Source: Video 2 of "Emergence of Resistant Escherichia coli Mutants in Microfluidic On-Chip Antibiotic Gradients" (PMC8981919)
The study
The authors load motile, initially non-resistant E. coli into a flow-free microfluidic channel with a linear gradient of ciprofloxacin, an antibiotic that inhibits cell division. They follow the population for up to 72 h, then test and sequence recovered cells.

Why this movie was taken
It is one of the time-lapse recordings of how bacteria are distributed across the channel. Strain JEK1036 (W3110) carries GFP induced with IPTG; green is fluorescence from the bacteria. Typically about 100,000 cells are loaded, spread evenly. Single panel, seen across the 1.2 mm channel width. The left reservoir holds LB medium with ciprofloxacin at 3x MIC (48 ng/ml; MIC is the minimal inhibitory concentration), the right reservoir LB alone, so the drug falls from left to right. 30°C, 10x or 20x objective, an image every 10 min; printed clock 6.63 to 72.08 h. Scale bar 200 µm.

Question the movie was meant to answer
How do the distribution and brightness of the bacterial population across the gradient change over time?

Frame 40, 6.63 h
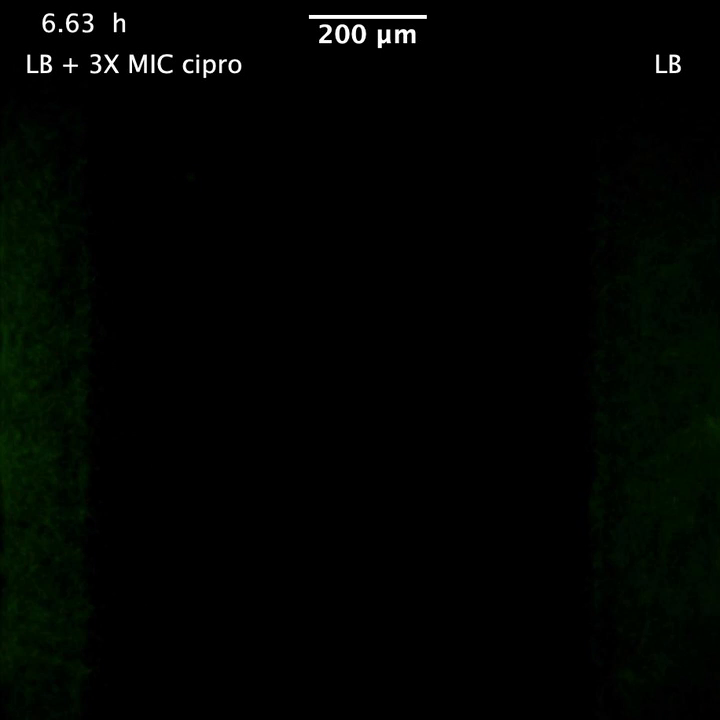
The system is a population of motile *E. coli* carrying IPTG-induced GFP, confined in a flow-free channel where diffusion alone sets up the ciprofloxacin gradient. Cells are able to swim across it, probably following nutrients, oxygen and each other's signals, though single cells are not resolved here. From other work, ciprofloxacin traps DNA gyrase and topoisomerase IV on cut DNA. The resulting SOS response blocks division, largely through sulA, while cells keep elongating into filaments (PMC10410211). The experiment asks where such cells persist, move or grow, and whether resistant descendants arise.

Apart from one fixed speck, GFP is undetectable for about 4.5 h. It then rises along the reservoir facing ciprofloxacin, and nearly an hour later along the LB reservoir. At 6.63 h it is still weak and confined to these two bands. Given even loading, the cells have probably already redistributed or grown unequally, although the dark middle may still hold cells too dim to detect. The band on the drug side leads and is the brighter one, despite facing nominally more than about 2.5x MIC if the gradient spans the whole field; the band on the LB side sits below about 0.5x MIC. The drug has therefore not cleared fluorescent cells from its own side. They may be filamenting and retaining GFP, and both bands may reflect attraction to fresh medium, or oxygen that GFP needs to mature. Brightness alone cannot separate cell number from GFP per cell, nor show viability, and the sharp inner edges probably partly reflect device structure or a display cutoff.

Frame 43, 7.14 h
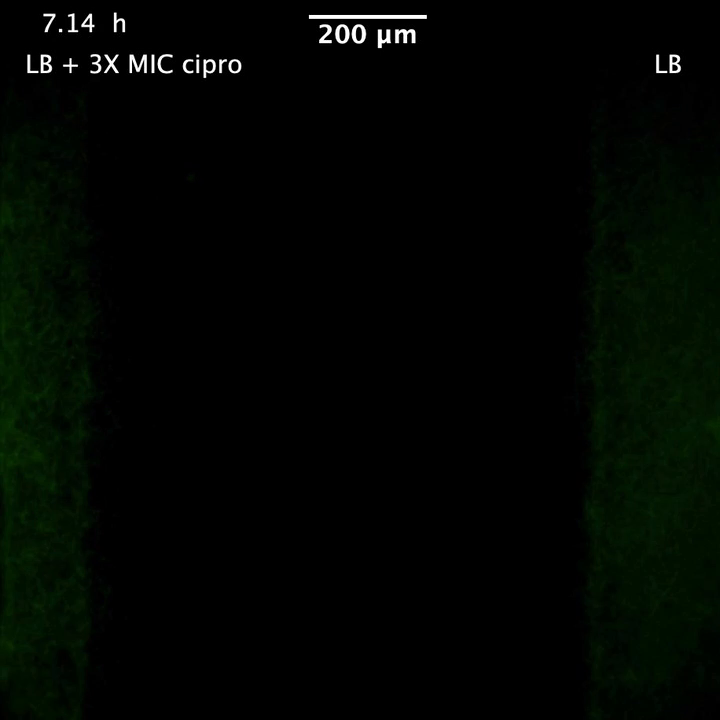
The population on the drug-free LB side is gaining GFP fast, while the population facing ciprofloxacin gains more slowly. Over about 30 minutes the LB-side signal nearly doubles and fills in its patchy areas, nearly catching up with the drug-side band. This pace fits growth: in other work *E. coli* in LB at 30°C doubles in roughly 30 to 45 minutes, and cells exposed to little drug can keep dividing and making GFP. Cells swimming in from the dark middle, or GFP maturing in cells already there, could add to it.

The drug-side cells brighten by roughly a quarter over the same half hour. Blocked division with continued, slower elongation and GFP synthesis probably explains this, but viability remains unknown.

The LB-side band brightens with its inner edge almost fixed, so its cells are accumulating signal in place rather than advancing. A simple display cutoff on a gradual slope should have shifted outward, so a device boundary or a genuinely steep change in the population now seems likelier.

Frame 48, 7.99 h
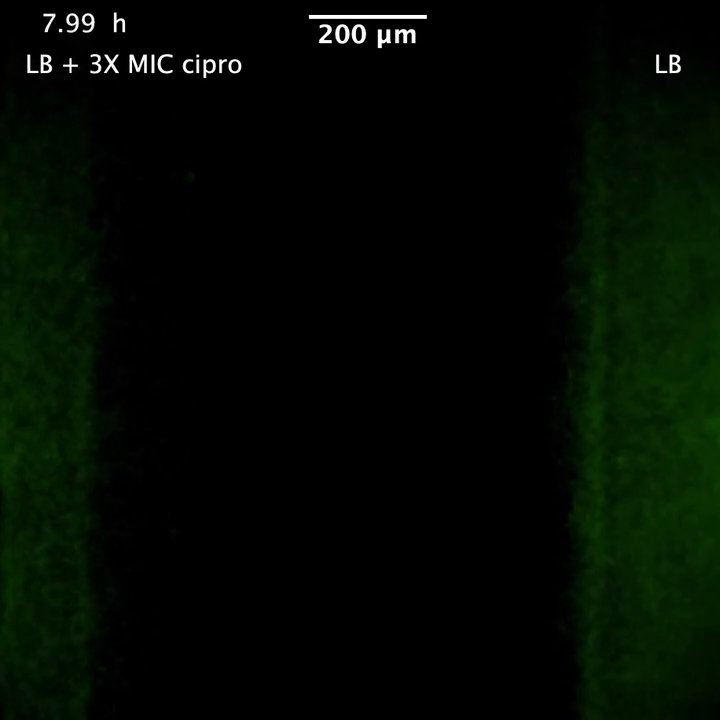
The population on the LB side keeps gaining GFP and now outshines the drug-side population, reversing the order at the start. Its fluorescence has clearly strengthened across the whole band over about 50 minutes. Cells dividing under little drug and making more GFP best explain this, although influx or GFP maturation could still contribute.

The LB-side cells also begin to extend inward. A brighter strip forms along the old inner edge, and a fainter, ragged fringe reaches roughly 30–40 µm beyond it. The strip's straightness and fixed place suggest cells collecting at a device boundary, while the fringe is probably spillover by growth or swimming, or dim cells crossing the detection limit. So the edge is no longer fixed, and it is not a barrier the signal cannot pass.

The drug-side population brightens more modestly and has a faint inner fringe too. It therefore probably still makes GFP, consistent with cells elongating without dividing, but division and viability cannot be judged here. The middle remains largely undetectable.

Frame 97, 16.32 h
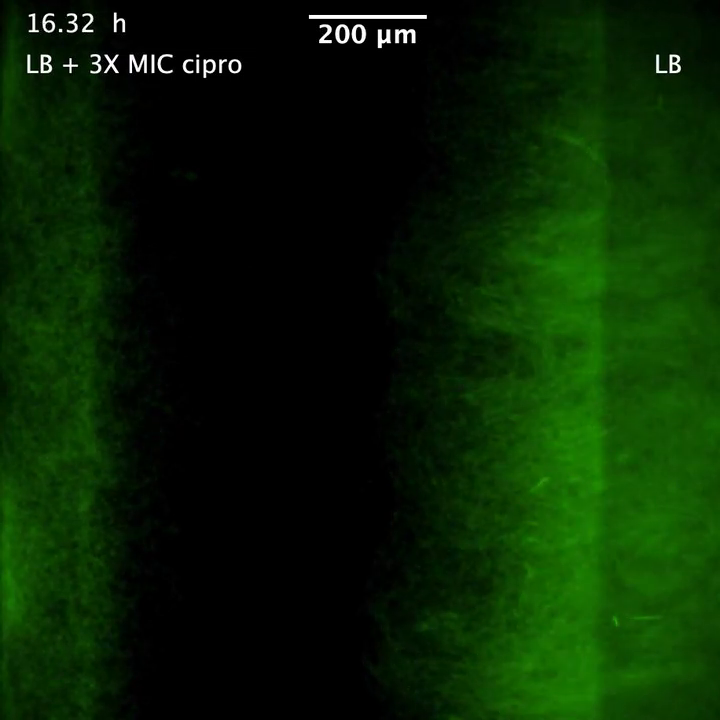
The LB-side population is expanding up the ciprofloxacin gradient. Its front advances roughly 250–300 µm in 8 h, about 35 µm/h on average, which is far slower than *E. coli* swims. Growth, nutrient or oxygen supply, or drug tolerance therefore probably sets the pace, and the early fringe was the start of this advance. If the gradient is linear across the field, the front has moved from about 0.6x to 1.3–1.4x MIC. Resistance need not explain this, since dense populations and filaments can tolerate such doses.

Late in the interval, GFP rises steeply just inside the fixed boundary, at nominally 0.5–0.75x MIC. Cells there may be accumulating, or filamenting and retaining GFP. A few bright threads, from tens of micrometres to more than 100 µm long, fit filaments, though clumps or bundles are possible. The step at the boundary persists with cells on both sides, supporting a device structure.

The drug-side population also brightens, about twofold, but extends inward only slightly, so it probably still makes GFP under drug. Its viability stays unknown, and the middle ahead of the front remains undetectable.

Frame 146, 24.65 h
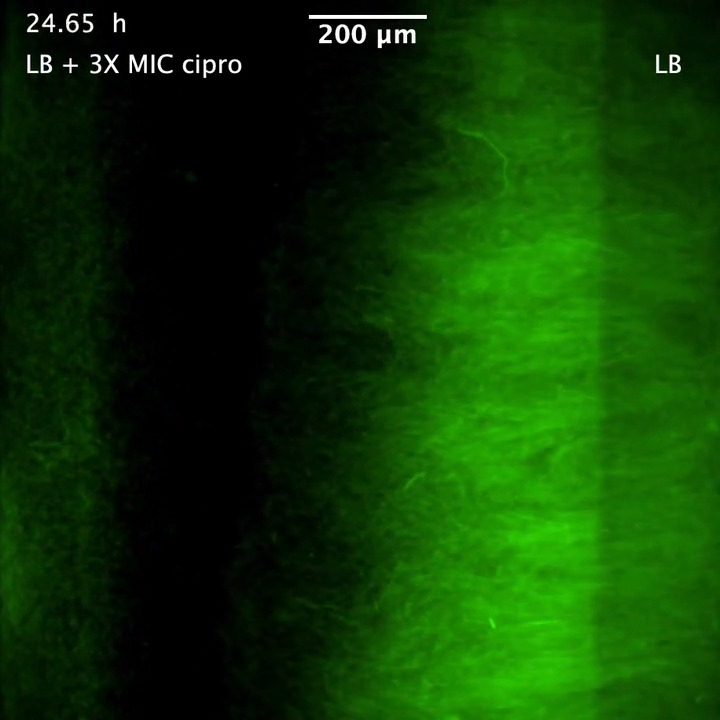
The LB-side population is now spreading as a cohesive, growing mass, with growth behind the front probably pushing the cells ahead of it. Individual threads keep their shapes while moving roughly 170–215 µm toward the drug, alongside a dark gap and the front itself. Neighbouring threads also separate, which fits expansion within the mass, and individual swimming would scatter these landmarks. They may be held together by entangled filaments or biofilm matrix. A faint clump in the middle stays put, but it has been fixed there from the start, so it is probably stuck to the device and cannot rule out flow.

The front reaches nominally 1.8–2x MIC, but the tracked threads slow from about 30–38 to 16 µm/h. Drug, nutrient depletion or crowding could be limiting growth; resistance is not shown. GFP intensifies inside the fixed boundary, and threads cross it, so the step there probably partly reflects device depth rather than only accumulation.

From about 24 h a dim patch begins to form within the LB-side band, so some cells there are less fluorescent, sparser or newly different from their neighbours. The drug-side population gradually dims, so it no longer gains net GFP; lysis, reduced synthesis, dispersal or bleaching could explain this.

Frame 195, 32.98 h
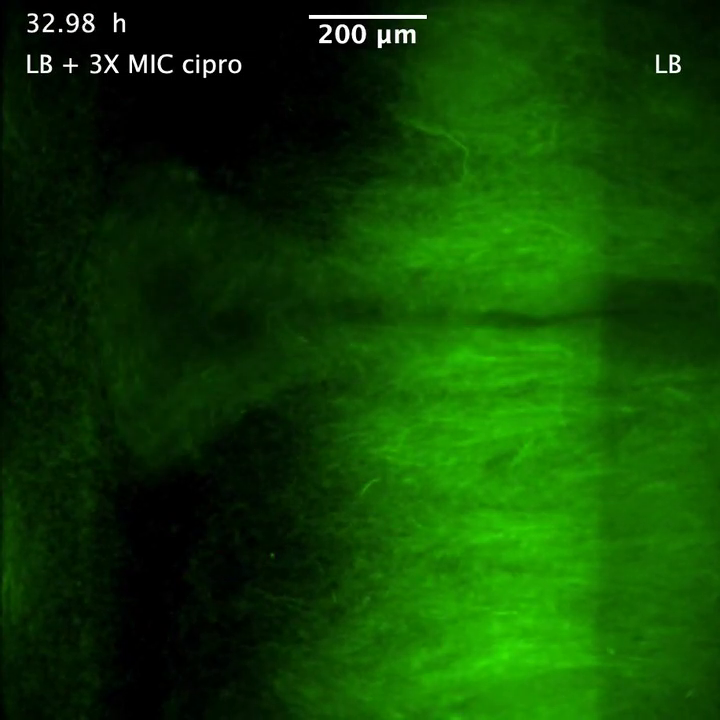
A second, distinct population has probably broken through the filament mat. The dim patch in the LB-side band first widens slowly, from about 35 µm at 25.7 h to 145 µm by 30.4 h, then wedges the filaments apart and crosses the mat along a narrow corridor. Past the mat it fans out into a smooth, faintly fluorescent lobe roughly 500 µm wide, nominally at 1.7–2.6x MIC. Its tip accelerates from about 50 µm/h within the LB-side band, through roughly 100 µm/h on entering the mat, to about 300 µm/h or more once through the dense filaments, then slows near the drug-side boundary.

The surrounding threads keep creeping up-gradient at only 8–11 µm/h, so the whole mat was not swept along by flow. The lobe shows no threads, which fits short cells still dividing under drug. Their growth could supply the push, and the gradual widening before breakthrough fits growth better than a sudden tear. Low GFP per cell, from fast growth or reduced expression, would explain why they look dark against the mat.

Resistance is now a serious possibility, but unproven: a fluid-filled tear or jet carrying loose cells could look similar late in the event. The drug-side population stays dim.

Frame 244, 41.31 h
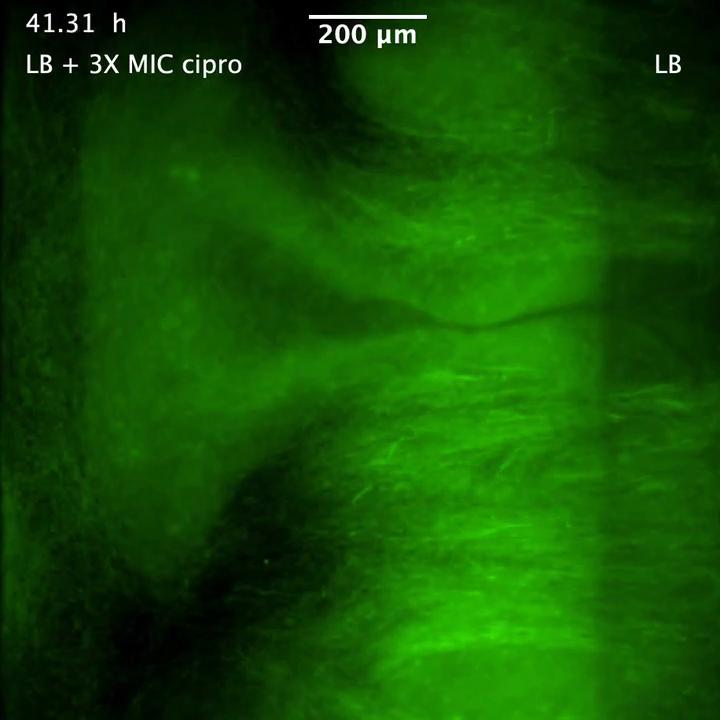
The breakthrough population is now establishing itself under nominally about 1.7–2.6x MIC. Its fluorescence rises steadily for 8 h, first along the drug-side boundary and the lobe's flanks, then into the dark core. This sustained filling weakens the idea of a purely fluid-filled tear and fits cells multiplying there, perhaps fed by fresh LB from the drug reservoir. Continued inflow or GFP synthesis in existing cells could contribute, so resistance is likelier but still unproven.

Stopped at the boundary, the lobe spreads along it from about 520 to 870 µm wide, faster in the first 3 h. A bright clump stays put as the edge passes it, so it is probably stuck to the surface.

Smooth, thread-free masses flanking the corridor farther off also enlarge and bend neighbouring filaments, suggesting other pockets of shorter cells. The corridor narrows to a pinched neck, probably squeezed by growth alongside. Much of the filament mat dims, so its cells are losing net GFP or being displaced.

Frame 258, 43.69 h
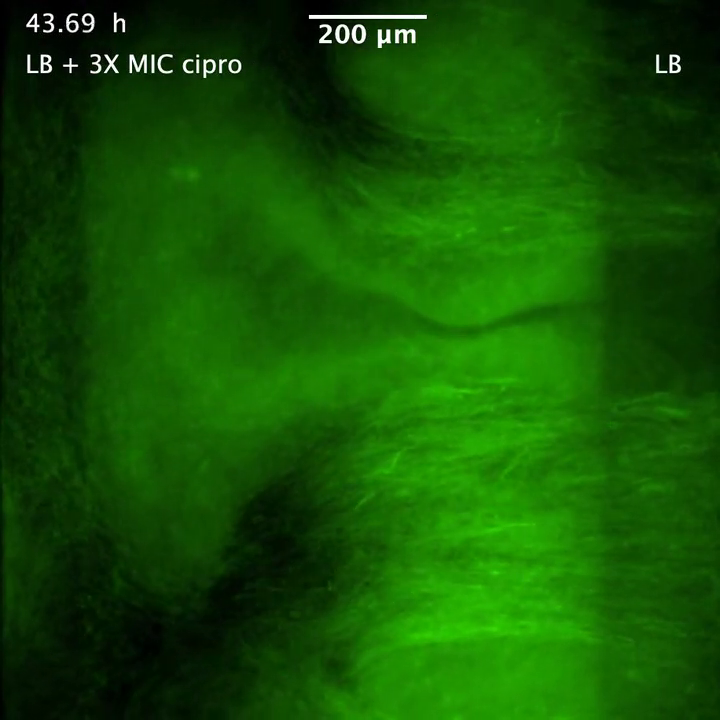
The smooth, thread-free populations are still expanding and squeezing the filament mat between them, until the whole mass starts to slip back. Over 2.4 h the threads beside the corridor shift about 15–20 µm sideways, away from it. The mass at the opposite edge of that filament band pushes its border roughly 15 µm toward them and extends up-gradient. Short cells dividing under drug would explain this local pressure, although the cells themselves are not resolved. Individual threads in the mat barely advance, so the filaments seem to be pushed aside more than growing forward.

The breakthrough lobe stays against the drug-side boundary and creeps perhaps 20–30 µm along it, while its core fills in and blends with its flanks. That fits continued multiplication or GFP production under drug, with expansion slowing. The neck stops narrowing, so supply through it remains possible. The drug-side population stays dim, and resistance remains unproven.

In the last 10 minutes nearly all the filaments shift together toward the LB side, by up to about 14 µm. That is the first coherent retreat, and far too sudden for growth, so a mechanical disturbance has probably begun.

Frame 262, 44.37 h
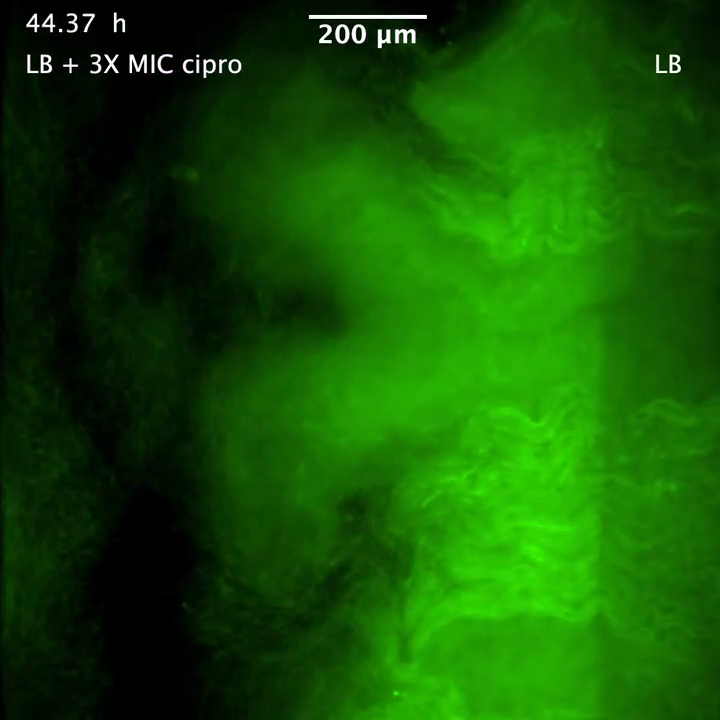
The whole bacterial mass is abruptly compressed toward the LB side, probably by a pressure or flow disturbance from the drug side rather than by growth. The breakthrough lobe pulls back roughly 200 µm from the drug-side boundary, more than half of it in the first 10 minutes, and then nearly stops. Growth cannot readily make a front retreat this fast. Active contraction or gel shrinkage seems less likely, because the long filaments buckle into waves and folds, as flexible fibres do when squeezed lengthwise. This supports the threads being filaments held in a cohesive mat.

The bright clump stays put, fitting surface attachment, and a sparse, dim layer remains behind the lobe. The corridor's dark neck closes, and GFP rises over much of the mat and adjoining masses, mostly because cells are packed closer, not because they made more reporter so quickly.

The displacement may also have disturbed the ciprofloxacin gradient, so position-based MIC estimates are now unreliable. Retreat says nothing about killing or lost resistance.

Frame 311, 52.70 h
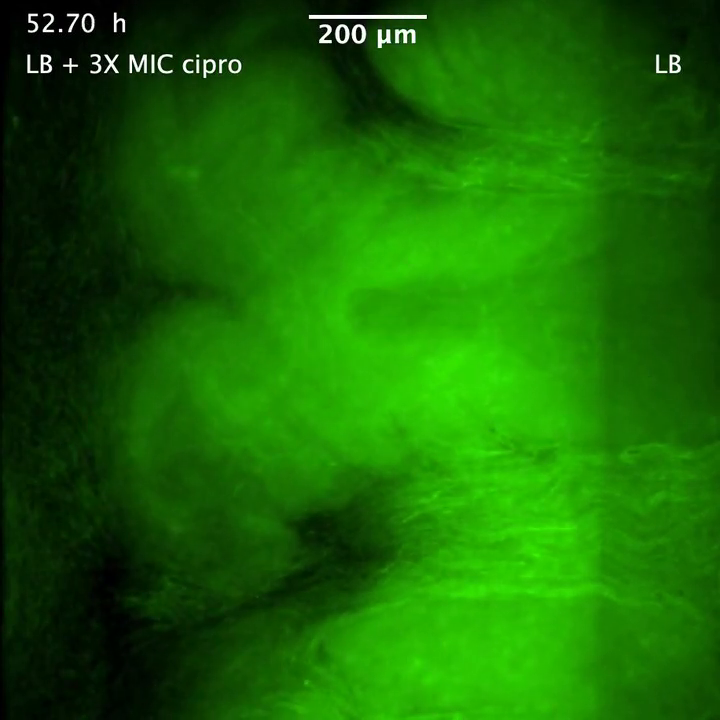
The compressed population is re-expanding toward the ciprofloxacin side, most likely by growth. Its two blunt lobes regain about 120–130 µm in 8 h, roughly 15 µm/h, and close in on the dark notch between them. Elastic recoil may have helped, but it would usually be fastest at first, whereas this advance is gradual and the folds straighten mainly after about 48 h. The smooth corridor population widens from roughly 270 to 430 µm and the neighbouring smooth mass also enlarges, so the filament bands are squeezed narrower and pulled straight. GFP rises as the area grows, with about a quarter more in the whole field, favouring new biomass over simple redistribution. Diffusion across 1.2 mm takes hours or less, so the gradient has probably re-formed if the reservoirs persist, but resistance remains unproven.

From about 50.7 h a dimmer, round-tipped finger becomes visible inside the corridor mass, already more than 200 µm from the LB-side boundary. A faint dim strip that drifted in from that boundary over the preceding hours, at roughly 40 µm/h, is probably its origin. The tip then advances at about 140 µm/h and lies some 430 µm from the boundary by 52.70 h, with a brighter rim of cells ahead of it. This gradual speeding up fits a growing, less fluorescent population pushing from behind, as suspected for the first breakthrough, although flow carrying dim cells cannot be excluded.

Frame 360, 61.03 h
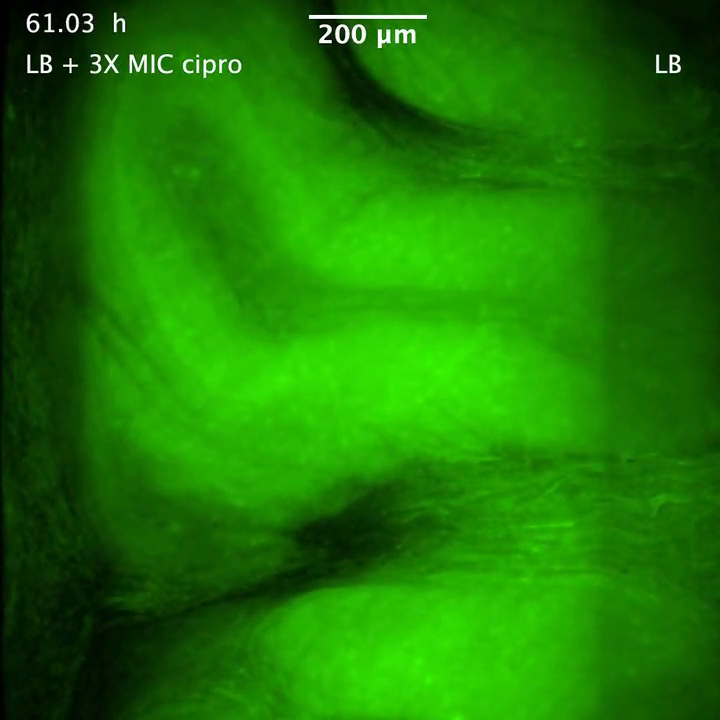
The dim population entering from the LB side is pushing through the corridor mass and driving it against the drug-side boundary. Its rounded finger turns into one lobe and slows from about 140 to roughly 30 µm/h by 58 h, compressing a brighter rim of cells around its tip. The lobes advance about 60 µm, merge across their notch, leaving creased dark seams, and then flatten and stop along the boundary, so confinement probably slows the finger. The smooth, thread-free mass yields like a soft fluid, as loosely packed short cells might. The bright clump stays put as the finger passes over it, which supports surface attachment.

The finger's core then fills with GFP and its edges blur, favouring dim cells that multiply, mix or mature GFP over plain fluid. What pushes it, growth near the LB reservoir or flow, remains unclear.

GFP strengthens in the smooth masses, and the one beyond the filament band extends about 75 µm up-gradient, while the filaments dim. This fits continued growth under drug, with resistance likely but unproven.

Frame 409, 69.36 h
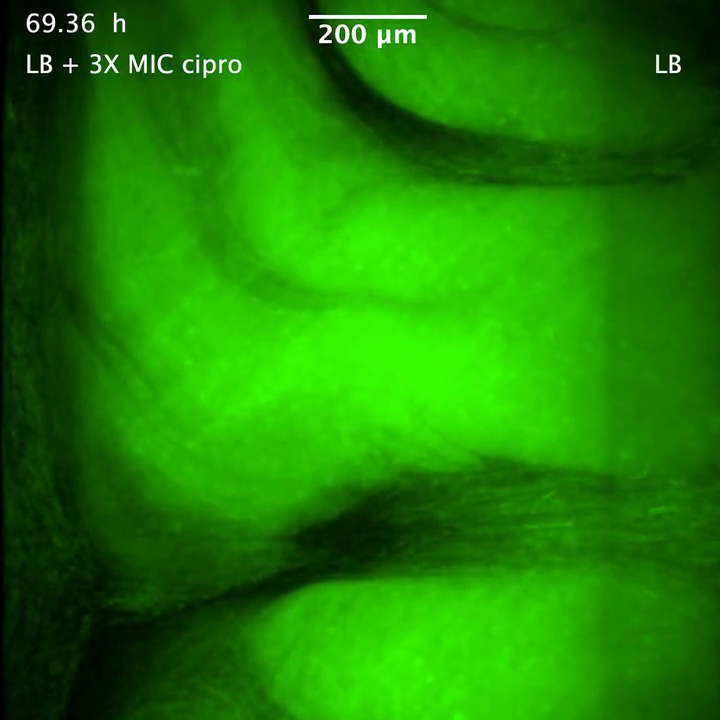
The smooth masses are filling the dim finger's path and closing it from both sides, which fits continued growth or GFP production in the corridor population. The path shrinks from a broad channel to a thin seam, and its LB-side stretch blends into the surrounding mass. The finger's blunt head is lost by about 66 h as the dim path lengthens along the drug-side boundary and out of view, so material probably escapes sideways where forward expansion is blocked. The surface-attached clump still does not move.

GFP strengthens most in the corridor mass, which also presses slightly into the filament bands; display saturation may hide further gains. The smooth mass beyond the lower filament band advances only about 30–35 µm in 8 h, much more slowly than before, so crowding, nutrients or drug may now limit it. Filaments there dim while a bright thread stays nearly in place, favouring GFP loss or reduced synthesis over displacement alone. Sustained gain under nominally high drug keeps resistance likely but unproven.

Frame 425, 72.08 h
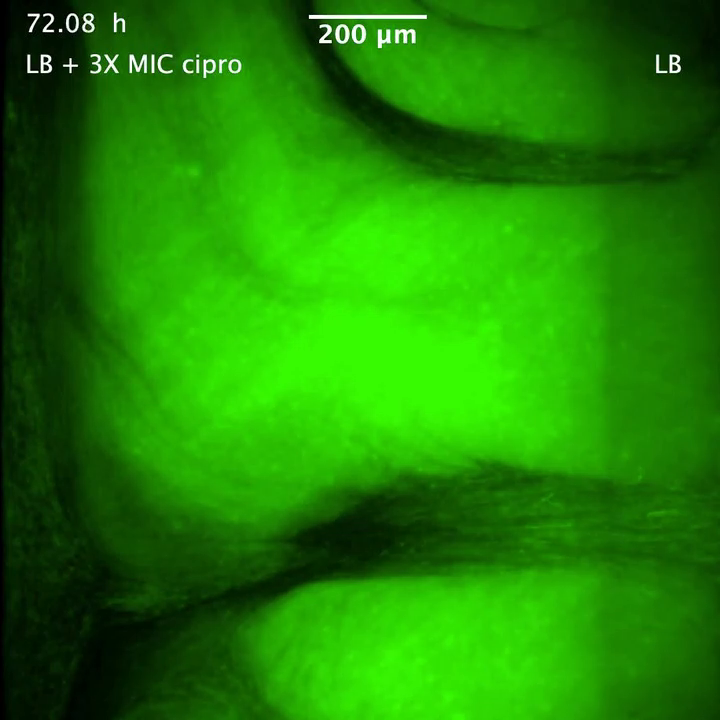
The dim finger's last trace is dissolving into the corridor population. Its seam loses contrast steadily over 2.7 h while staying almost in place, so cells within it are probably mixing with their neighbours, multiplying or making GFP, rather than only being squeezed out. The brightest core of the corridor mass spreads, though display saturation hides how much its cells gain. Cells nearer the drug-side boundary show no clear gain, and the surface-attached clump stays put.

The smooth mass beyond the lower filament band advances only about 10 µm up-gradient, and the one beyond the upper band nudges its filaments a few micrometres. Both therefore probably still grow, at about the same slow pace as over the previous hours, rather than having stopped. The compressed filaments remain dim.

By 72 h dense, thread-free populations dominate where the drug is nominally above MIC. This fits resistant, dividing descendants, but tolerance or a disturbed gradient could contribute; only testing and sequencing recovered cells can decide.

